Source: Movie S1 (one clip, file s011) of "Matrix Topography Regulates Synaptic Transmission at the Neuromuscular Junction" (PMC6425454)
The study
The authors grow mouse myotubes, from primary hind-limb myoblasts or the C2C12 line, on Matrigel-coated poly(urethane acrylate) that is flat or has grooves 200 or 1600 nm wide. Mouse cortical neural stem cells, as neurospheres, are plated on the myotubes and co-cultured for about 7 days. The authors test whether the substrate affects myotubes, neurons and their junctions.

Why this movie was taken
It belongs to the functional tests, in which cultures are filmed while glutamate (a neurotransmitter) or curare (an acetylcholine receptor antagonist) is added. Controls are myotubes without neural stem cells. Which cell source, substrate, drug and co-culture state this clip shows is not stated. Single transmitted-light view on an inverted microscope, no fluorescent marker. Recording is given as 30 frames per second; many of the 172 frames are repeats. No clock or scale bar.

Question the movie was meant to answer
Do the myotubes move or contract, where and how often, and does this change during the clip?

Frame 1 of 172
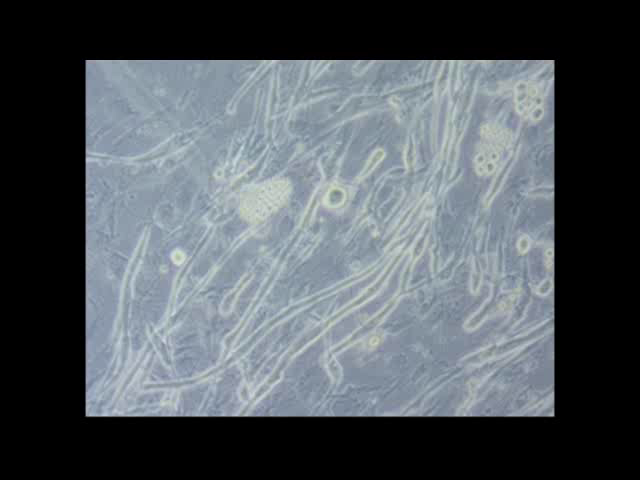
The culture is a sheet of myotubes, multinucleated muscle cells made when myoblasts line up and fuse. Long, smooth-sided tubes run mostly along one oblique axis, and several converge into a bundle that fans out toward the centre. Others cross at different angles or end in blunt, club-shaped tips, so alignment is only partial and does not by itself identify the substrate.

In a mature myotube, depolarization triggers calcium release from the sarcoplasmic reticulum, and actin and myosin then shorten the cell. In co-culture, glutamate should excite neurons, which could release acetylcholine onto the muscle's receptors; curare would block that last step. Myotubes can also twitch spontaneously without nerve input, so movement alone would not prove a working junction.

Phase-bright round cells and compact clusters sit on or among the tubes. The granular clusters could be neurosphere remnants, but detached or dying muscle cells, or droplets, are also possible without a marker. I cannot distinguish neurites from thin myotubes or myoblasts here.

The myotubes are well formed and many keep intact, continuous outlines, but one still frame cannot show whether they are resting or contracting. The convergent bundle and attached round cells give useful landmarks: shortening should pull them, and coupled neighbours should move together.

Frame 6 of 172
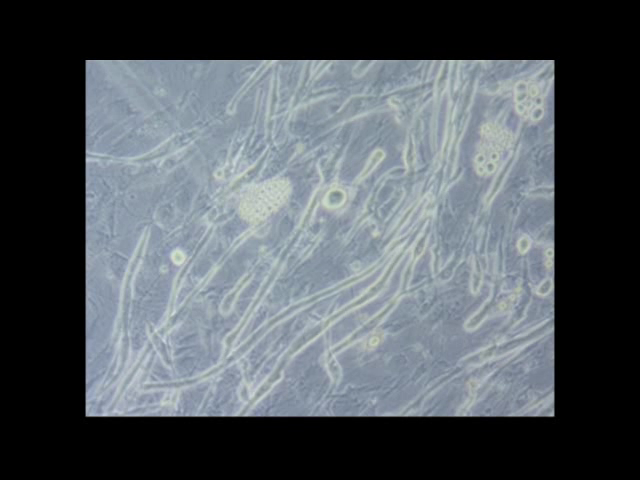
The myotubes of the convergent bundle give a first small twitch by the end of this interval. Their middle strands slide along their own length toward the meeting point, by about a twentieth of the large round cell's diameter. The tubes beside that round cell move the opposite way, away from the top of the field, and tug the cell slightly with them. The granular cluster next to it, the bare areas and the right-hand club-shaped tip do not shift, so this is a local pull and not drift or a change of focus.

The likely cause is calcium release letting myosin pull on actin in one or two tubes, with neighbours dragged through shared attachments. Two groups moving in opposite directions suggests either two active tubes firing together or one tube pulling on both ends of a linked network; this view cannot tell which. The picture is renewed only about every 0.2 seconds, so the onset cannot be timed more finely and a very short twitch could be missed.

Movement without any visible trigger fits spontaneous firing, which myotubes without nerves also show, but nerve drive is not excluded.

The granular clusters now resolve into tightly packed, refractile spherules of fairly even size within each group. That makes lipid droplets, perhaps in fat-forming cells that can accompany primary muscle cultures, a more serious alternative to neurosphere remnants.

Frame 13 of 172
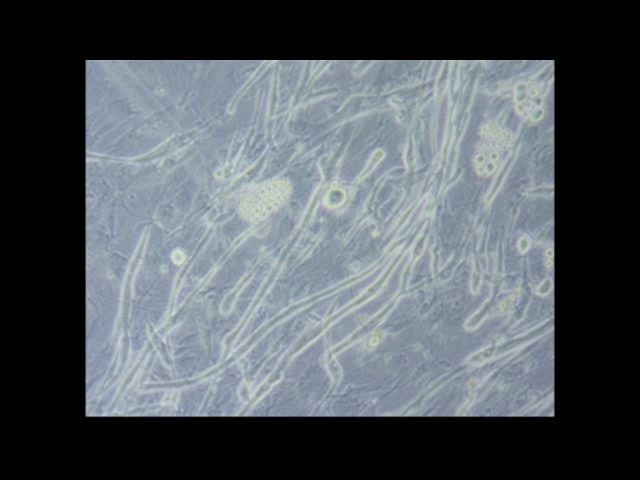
The bundle relaxes, and a different myotube begins to shorten. The middle strands return fully to their starting position within about 0.2 seconds, and the tubes beside the large round cell go most of the way back, which is the quick reversal expected of a twitch as calcium returns to the sarcoplasmic reticulum and myosin lets go.

At the same time the right-hand club-shaped tube starts to draw its free tip back along its shaft, and the long tubes near it shift as well. That movement starts while the bundle is relaxing, so the right-hand group is not simply being pulled by the bundle and probably has its own excitation. The left-hand tubes and the granular cluster by the round cell stay still.

These tubes are therefore excitable and able to shorten, which argues against a complete block or general immaturity. Separate groups firing at different moments fit spontaneous activity of individual tubes, but separate nerve contacts could produce the same pattern.

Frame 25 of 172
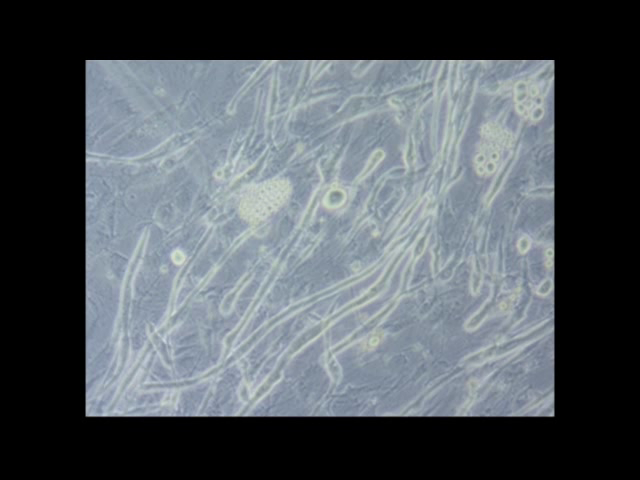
The right-hand club-shaped tube completes a small twitch of its own, and the bundle then twitches a second time. The right tip retracts further, to about a twentieth of the large round cell's diameter, while the bundle rests. It is nearly back out by the end, just as the middle strands of the bundle again slide toward their meeting point and the tubes beside the large round cell again pull the other way, tugging that cell. The strands travel slightly farther than in the first twitch, along the same path.

The repeat of the same displacement in the same tubes, about 0.6 seconds after the first, makes a recurrent twitch the likely reading, with calcium release driving myosin each time. The right-hand tube works out of step with the bundle, so at this stage excitation is not shared across the sheet. The granular cluster and bare areas stay in place, which rules out drift as the cause.

Repetition without a visible trigger favours spontaneous firing, but does not exclude intermittent nerve drive.

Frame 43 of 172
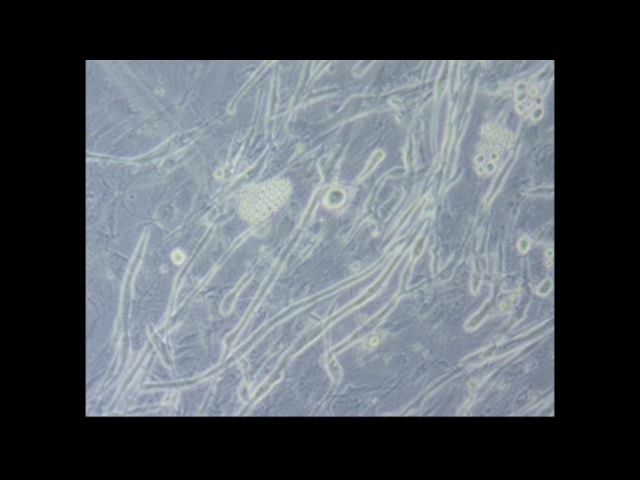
The bundle relaxes, twitches a third time and relaxes again. Its middle strands are almost back at rest within about 0.2 seconds, slide toward the meeting point again about 0.4 seconds after the second twitch began, and have returned by the end. The third displacement is as large as the second. Each visible twitch fills only one of the roughly 0.2-second picture intervals, a reasonable pace for calcium to be released and pumped back in a cultured myotube.

The tubes beside the large round cell, and the cell itself, go through the same cycle but remain mostly pulled at the end, when the bundle is already at rest. The two groups are therefore only loosely linked: they often fire together, yet one can stay shortened, or fire again, without the other. The right-hand club-shaped tube stays at rest throughout.

Three bundle twitches have now appeared at gaps of about 0.6 and 0.4 seconds, roughly two per second and not strictly regular. With so few pictures per second the true rate could be higher. Such a rhythm can arise within the muscle or from nerve input.

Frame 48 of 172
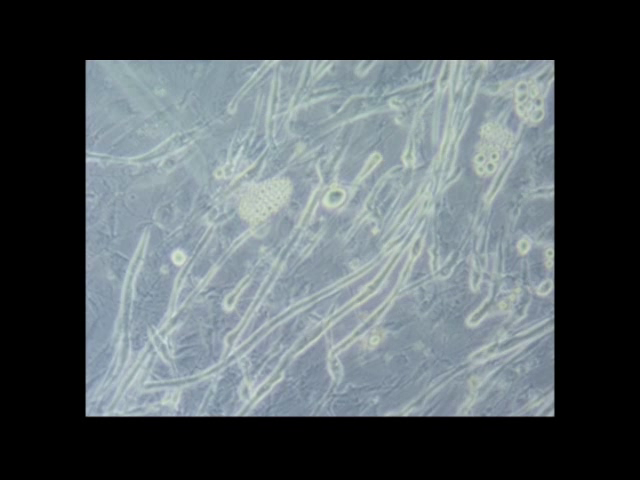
Many myotubes now contract together within one picture interval of about 0.2 seconds, far more strongly than in the earlier small twitches. The club-shaped tube beside the large round cell pulls its tip down along its own shaft by about a quarter of that cell's diameter, and the left and right club-shaped tips draw up along theirs by somewhat less. The tube just left of the bundle gathers into a compact end, the bundle's meeting point is dragged toward the top of the field, and the large round cell is squeezed to a smaller, more oval outline. Even the tapered tube at the left edge draws its tip back a little. The tips move in opposing directions and the granular cluster by the round cell barely moves, which argues against drift or fluid flow.

Free tips probably retract most because little resists myosin there, whereas anchored tubes build tension instead. Groups that had twitched out of step now act at once, so they probably share a trigger. In rat myotubes grown without neurons, near-synchronous firing points to electrical coupling between tubes (PMC5095645); nerve input or pull through the cell layer are alternatives.

An outside stimulus is also possible: the whole field, bare areas included, brightens unevenly at this moment, as it might if the bath surface were disturbed by an added solution or a knock. The movie does not show which, or whether any drug was given.

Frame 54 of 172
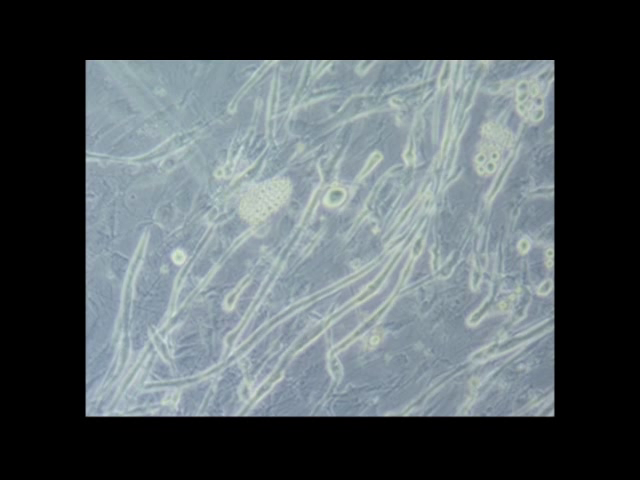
The contracted myotubes are still short, but relaxation has begun unevenly. The club-shaped tip beside the large round cell has already moved back out by about a fifth of its retraction. The left tip has hardly moved and the right tip not at all, and the end of the tube left of the bundle is drawn up further. The bundle's strands release their sideways pull, but its meeting point stays dragged toward the top of the field. The tapered tube at the left edge gives back part of its small movement.

Different tubes therefore hold the contraction for different times. In those still short, calcium probably stays high enough to keep myosin attached, either because an immature sarcoplasmic reticulum clears it slowly or because the tubes were excited more than once. The bundle's earlier twitches reversed fully within this time, so this event is stronger or longer.

The uneven brightness across the field is also starting to fade, which fits a passing disturbance of the bath rather than a change in the cells. The trigger remains unknown.

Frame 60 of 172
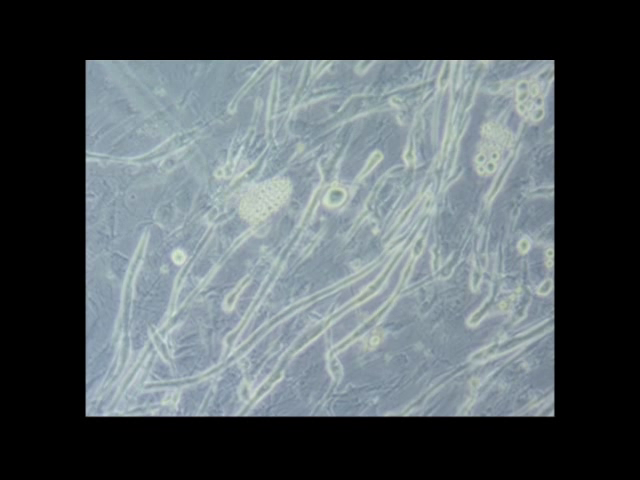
The contracted myotubes are now relaxing, slowly and at different rates. The club-shaped tip beside the large round cell has regained nearly two fifths of its retraction, while the left and right tips have moved back only a little. The bundle's meeting point eases downward, its strands straighten, and the end of the tube left of the bundle drops back part of the way. The tubes beside the large round cell release some of their pull on it.

This makes a lasting contracture or loss of adhesion less likely. As calcium is pumped back into the sarcoplasmic reticulum, fewer myosin heads hold actin and elastic attachments can re-extend the tubes. Shortening took 0.2 seconds at most, but after about 0.4 seconds even the fastest tip is less than half recovered, so relaxation is clearly the slower step. A free tip has little to pull it outward except its own elasticity and the layer beneath, which may add to the delay. Nothing here identifies the trigger.

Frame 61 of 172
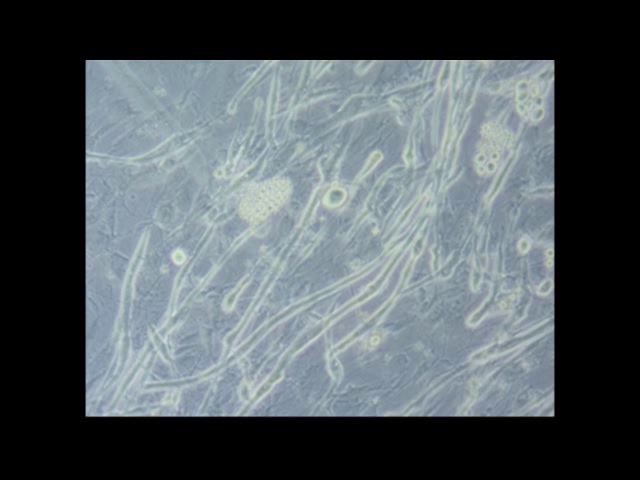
The myotubes do not visibly move in this single-frame step of about 0.03 seconds. The club-shaped tips, the tapered tube at the left edge and the strands of the convergent bundle all keep their positions, and the tube left of the bundle still has its compact, bright end. Fine texture sharpens across the whole culture at once, including bare areas between cells, which points to a video compression refresh rather than a cellular response.

The slow, partial relaxation suggested in the last note is therefore neither advanced nor reversed. One frame is too short to expect much: if calcium is still being pumped back into the sarcoplasmic reticulum and myosin is gradually letting go, the shift per frame would be below what can be resolved, and this could also be a repeated image. No new twitch begins, and the stillness says nothing about nerve drive or drug.

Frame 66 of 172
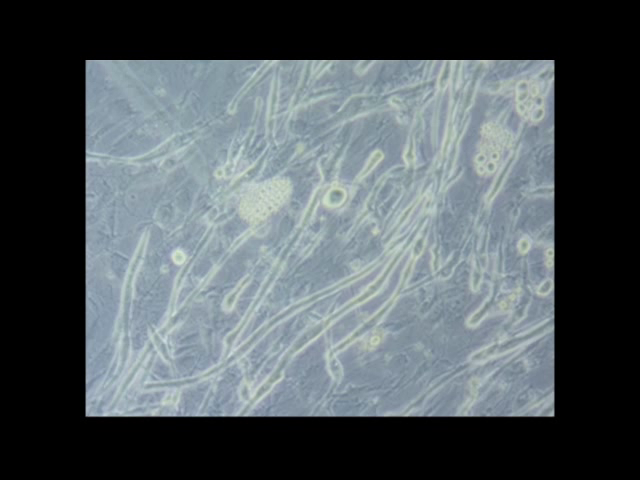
The myotubes keep relaxing. The club-shaped tip beside the large round cell moves out again and has now regained more than half of its retraction, about 0.6 seconds after the widespread contraction. The right tip has begun to move back, the left tip continues slowly, and the bundle's meeting point eases down a little more. The tapered tube at the left edge has settled.

The steady outward movement, without a jump or a reversal, fits calcium being gradually cleared while myosin lets go, with elastic attachments drawing the tubes back out. The tubes differ: one club-shaped tip is well on its way while the other two are still mostly short. They may differ in how fast their sarcoplasmic reticulum takes up calcium or in how firmly their tips stick to the layer below.

The bundle shows no new small twitch. It had been twitching about twice a second before the large contraction, so this is already a pause, though a short one.

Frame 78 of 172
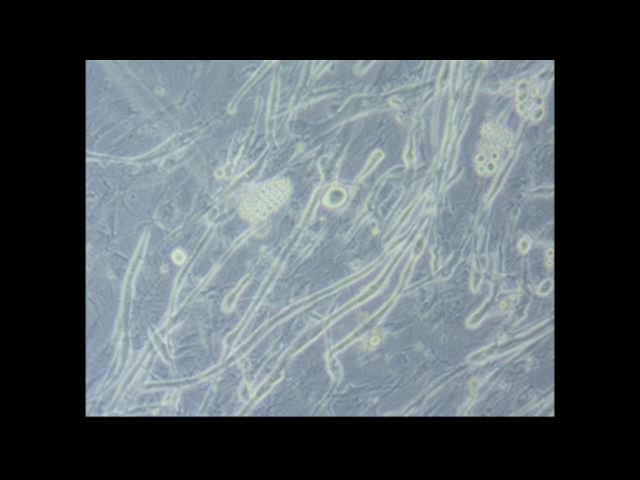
The myotubes continue to lengthen over these 0.4 seconds. The club-shaped tip beside the large round cell has regained about three quarters of its retraction, and the right tip moves back by a visible step, although it and the left tip are still clearly short. The long tubes next to the right tip also slide back. The bundle's meeting point, by contrast, has stopped returning and stays displaced toward the top of the field.

Roughly one second has passed since the widespread contraction. Continued slow lengthening fits calcium being cleared gradually and weak elastic recoil, and argues against ongoing fused twitches, which would hold the tips short. The bundle may have found a new resting position if an attachment slipped, or tubes entering it from above may still be under tension.

Small particles drift over the cells and the uneven brightness has largely gone, so the bath seems to be settling after a disturbance. The bundle still makes none of the small twitches it made before.

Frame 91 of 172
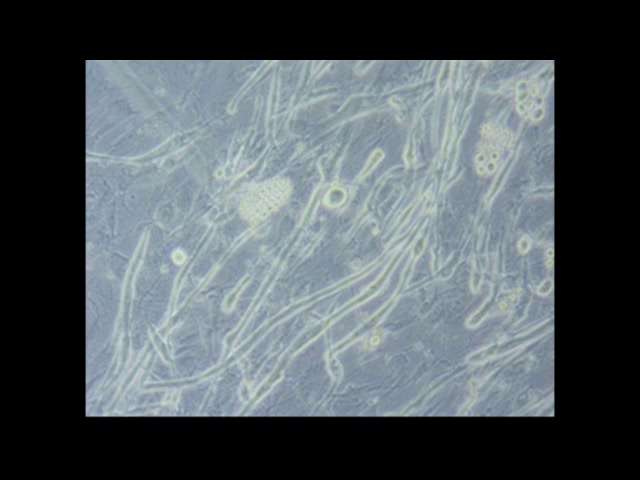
The myotubes re-extend more slowly now. The club-shaped tip beside the large round cell gains a little more length and is about four fifths recovered, and the right and left tips creep outward. The bundle's meeting point keeps its displaced position.

The movement per picture is shrinking, as expected when recovery approaches its end: most myosin has probably let go, and the last part depends on weak elastic pull and on drag from the layer beneath. About 1.4 seconds after the contraction, the three club-shaped tips still differ widely in how far they have come back, so local attachment probably matters as well as calcium clearance.

No tube twitches. The bundle had shown three small twitches within the first 1.6 seconds, so this silence now stands out. It could be refractory behaviour after a strong contraction, lasting inactivation of the channels that start firing, loss of a nerve input, or a drug effect; the frames cannot separate these. Particles still drift over the cells, but more slowly.

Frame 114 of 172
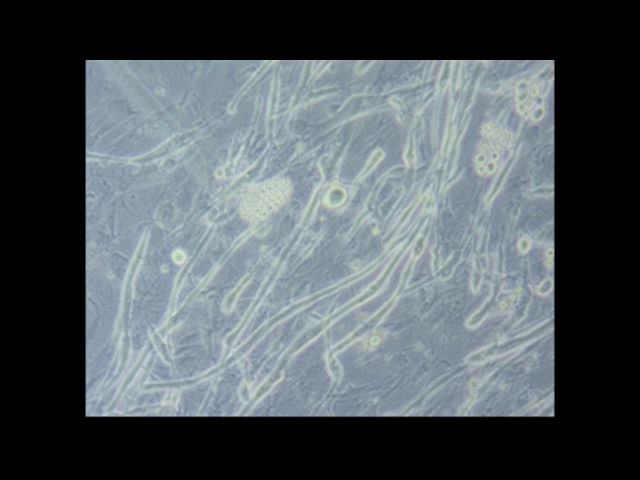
The myotubes lengthen slightly over nearly 0.8 seconds and do not twitch. The club-shaped tip beside the large round cell is within a small fraction of its resting position, and the right and left tips have crept further out but remain short. The large round cell and the tubes beside it also drift back. The bundle's strands hold their displaced position with no oscillation.

About 2.2 seconds have passed since the widespread contraction. Slow, smooth recovery without unevenness makes fused firing unlikely and fits tubes that are almost relaxed and being drawn out by weak elastic forces. The bundle twitched roughly twice a second at first, so several twitches would be expected in a pause this long if that rhythm had continued. The spontaneous activity has therefore stopped or become too weak to see.

The pause cannot be assigned to muscle, nerve or drug from this view alone.

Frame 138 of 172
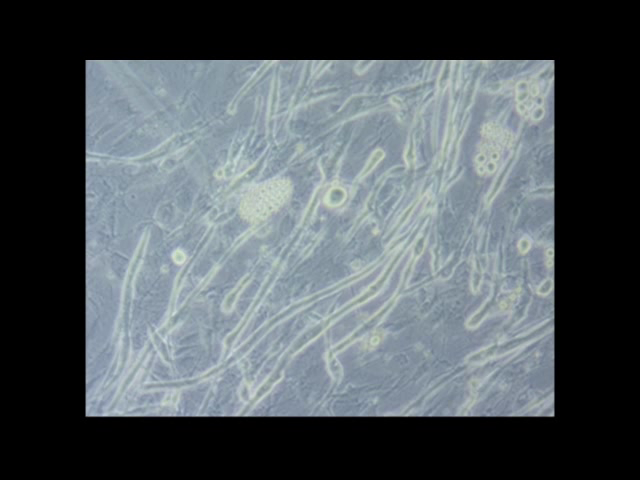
The myotubes stay free of twitches for another 0.8 seconds, while the last slow lengthening goes on. The club-shaped tip beside the large round cell is almost at its starting position and the right tip gains a little more length. The left tip hardly changes. The tubes beside the large round cell are back near rest, and the bundle keeps its displaced meeting point.

The pause since the widespread contraction is now about 3 seconds. Before it, the bundle twitched three times and the right-hand tube once, within 1.6 seconds. The change from frequent small local twitches to one large shared contraction and then silence is therefore more than irregular sampling of a slow beat. A strong, prolonged depolarization could produce it by inactivating sodium channels or acetylcholine receptors, and so could depletion of stored calcium or loss of an input; these are guesses.

Near-complete return of one tip shows that at least this tube has relaxed and is not in contracture.

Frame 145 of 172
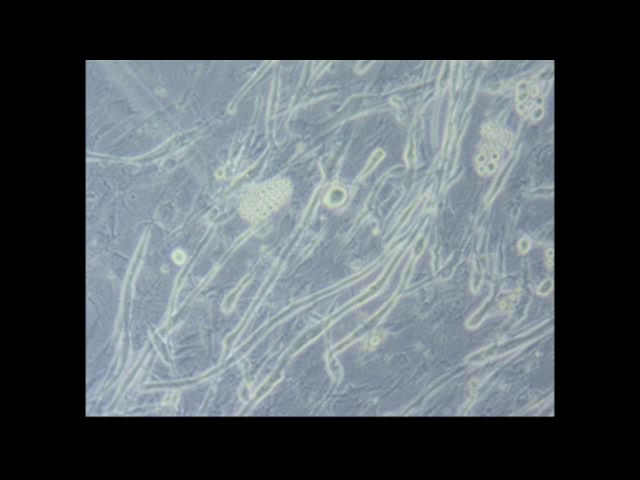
The myotubes stay mechanically quiet for another quarter of a second. No tube starts a twitch, and any further lengthening is too small to see. The club-shaped tip beside the large round cell is essentially back at its starting position, the other two remain partly short, and the bundle keeps its displaced position. Faint horizontal bands that cross cells and bare areas alike are probably vibration of the dish or camera and not a muscle response.

The pause since the widespread contraction is now about 3.2 seconds. Relaxation is close to complete in one tube and incomplete in others, so the difference probably lies in each tube's own calcium handling or attachment. The interval adds nothing on whether muscle excitability, nerve drive or a drug explains the silence.

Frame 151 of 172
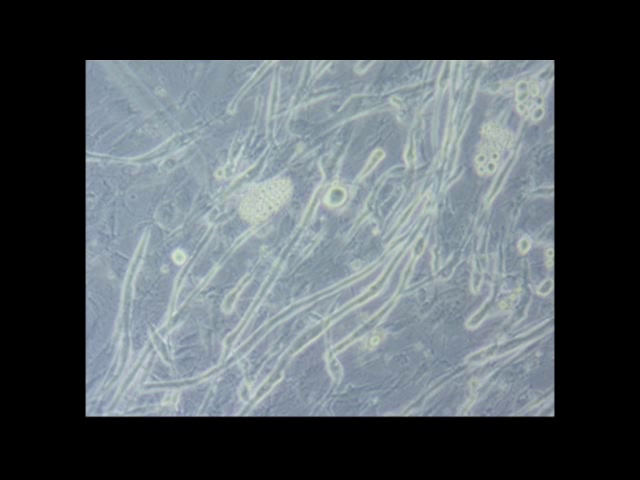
The myotubes stay mechanically quiet for another 0.2 seconds, extending the pause since the widespread contraction to about 3.4 seconds. The club-shaped tip beside the large round cell is back near its resting length, the left and right tips remain partly short, and the bundle keeps its displaced position. Near the left edge, the tapered tube holds its pointed end in place, and the small round cell beside the neighbouring tubes is not tugged, so no twitch has begun there either. Slight banding and sharpening cross cells and bare areas alike and are not a muscle response.

The interval is too short to change the reading: at least one tube has relaxed, and others have come back only part of the way. Any weak calcium signal or nerve input too small to move the cells would be invisible here.

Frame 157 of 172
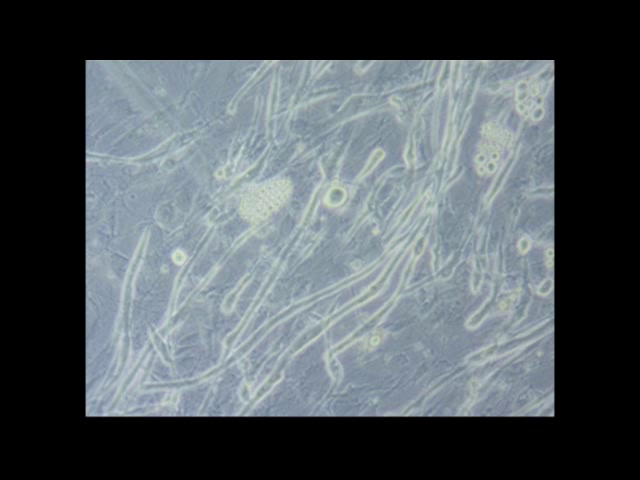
The myotubes stay mechanically quiet for another 0.2 seconds, so the pause since the widespread contraction reaches about 3.6 seconds. The tapered tube at the left edge keeps its pointed end beside the flat, spread cell next to it, and the neighbouring thin tubes and small round cell are not tugged. The club-shaped tips and the bundle hold their positions.

The flat cell is a poor tension gauge: it hardly shifted when the tapered tube drew its tip back in the widespread contraction, so its steady outline now says little. The better evidence is the tapered tip itself, which holds still. That tube took part weakly in the shared contraction, so the left-edge group is neither wholly uncoupled nor unable to contract. It may have fewer mature sarcomeres or firmer attachment, or may have been moved partly by its neighbours. The source of the earlier trigger remains open.

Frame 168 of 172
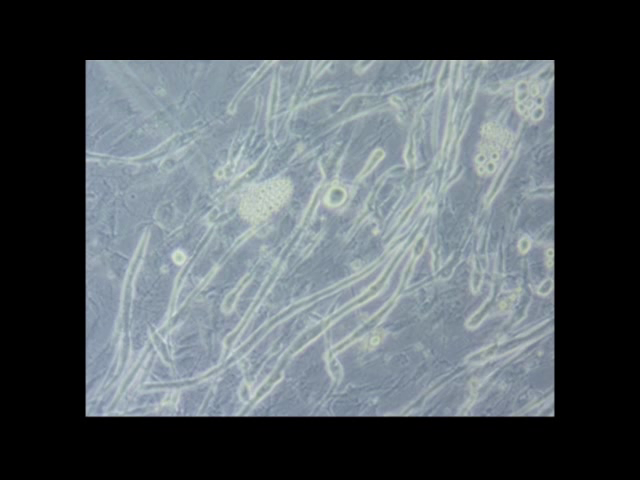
The myotubes stay mechanically quiet for nearly 0.4 seconds more, taking the pause since the widespread contraction to about 4 seconds with the clip almost over. The club-shaped tip beside the large round cell is back at its starting position, the left and right tips have recovered roughly two thirds of their retraction, and the bundle's meeting point stays displaced toward the top of the field. Very small shifts cross cells and bare areas in horizontal bands, which fits vibration and not contraction.

The visible activity has three phases: repeated small local twitches in the first 1.6 seconds, one strong contraction shared across the sheet, and slow relaxation without any further twitch. The tubes can clearly turn excitation into shortening and at least some can relax fully. The long silence could reflect exhausted or inactivated excitability, a lull in nerve drive or a drug effect. The bundle's lasting displacement could be a slipped attachment or residual tension.

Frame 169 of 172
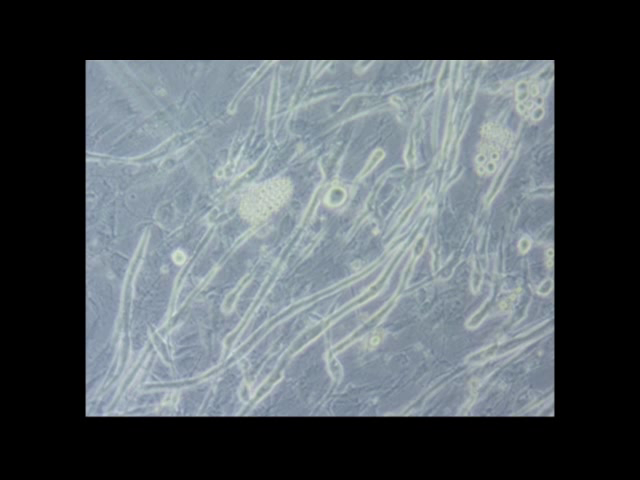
The myotubes stay mechanically quiet in this single-frame step of about 0.03 seconds. The left club-shaped tip keeps its length, the long tubes beside it keep their junctions and bends, and the small round cell next to them is not tugged. Fine texture changes slightly across cells and bare areas alike, so it reflects compression, not shortening.

Faint parallel creases in the layer between the flat cell and the long tubes also hold their pattern. If they are folds in the Matrigel or in thin underlying cells, a new pull from neighbouring tubes would probably shift them, so their steadiness weakly supports the absence of a local twitch. One frame is too short to change the reading: small local twitches, one shared contraction, then about 4 seconds of relaxation and silence, with the trigger unknown.

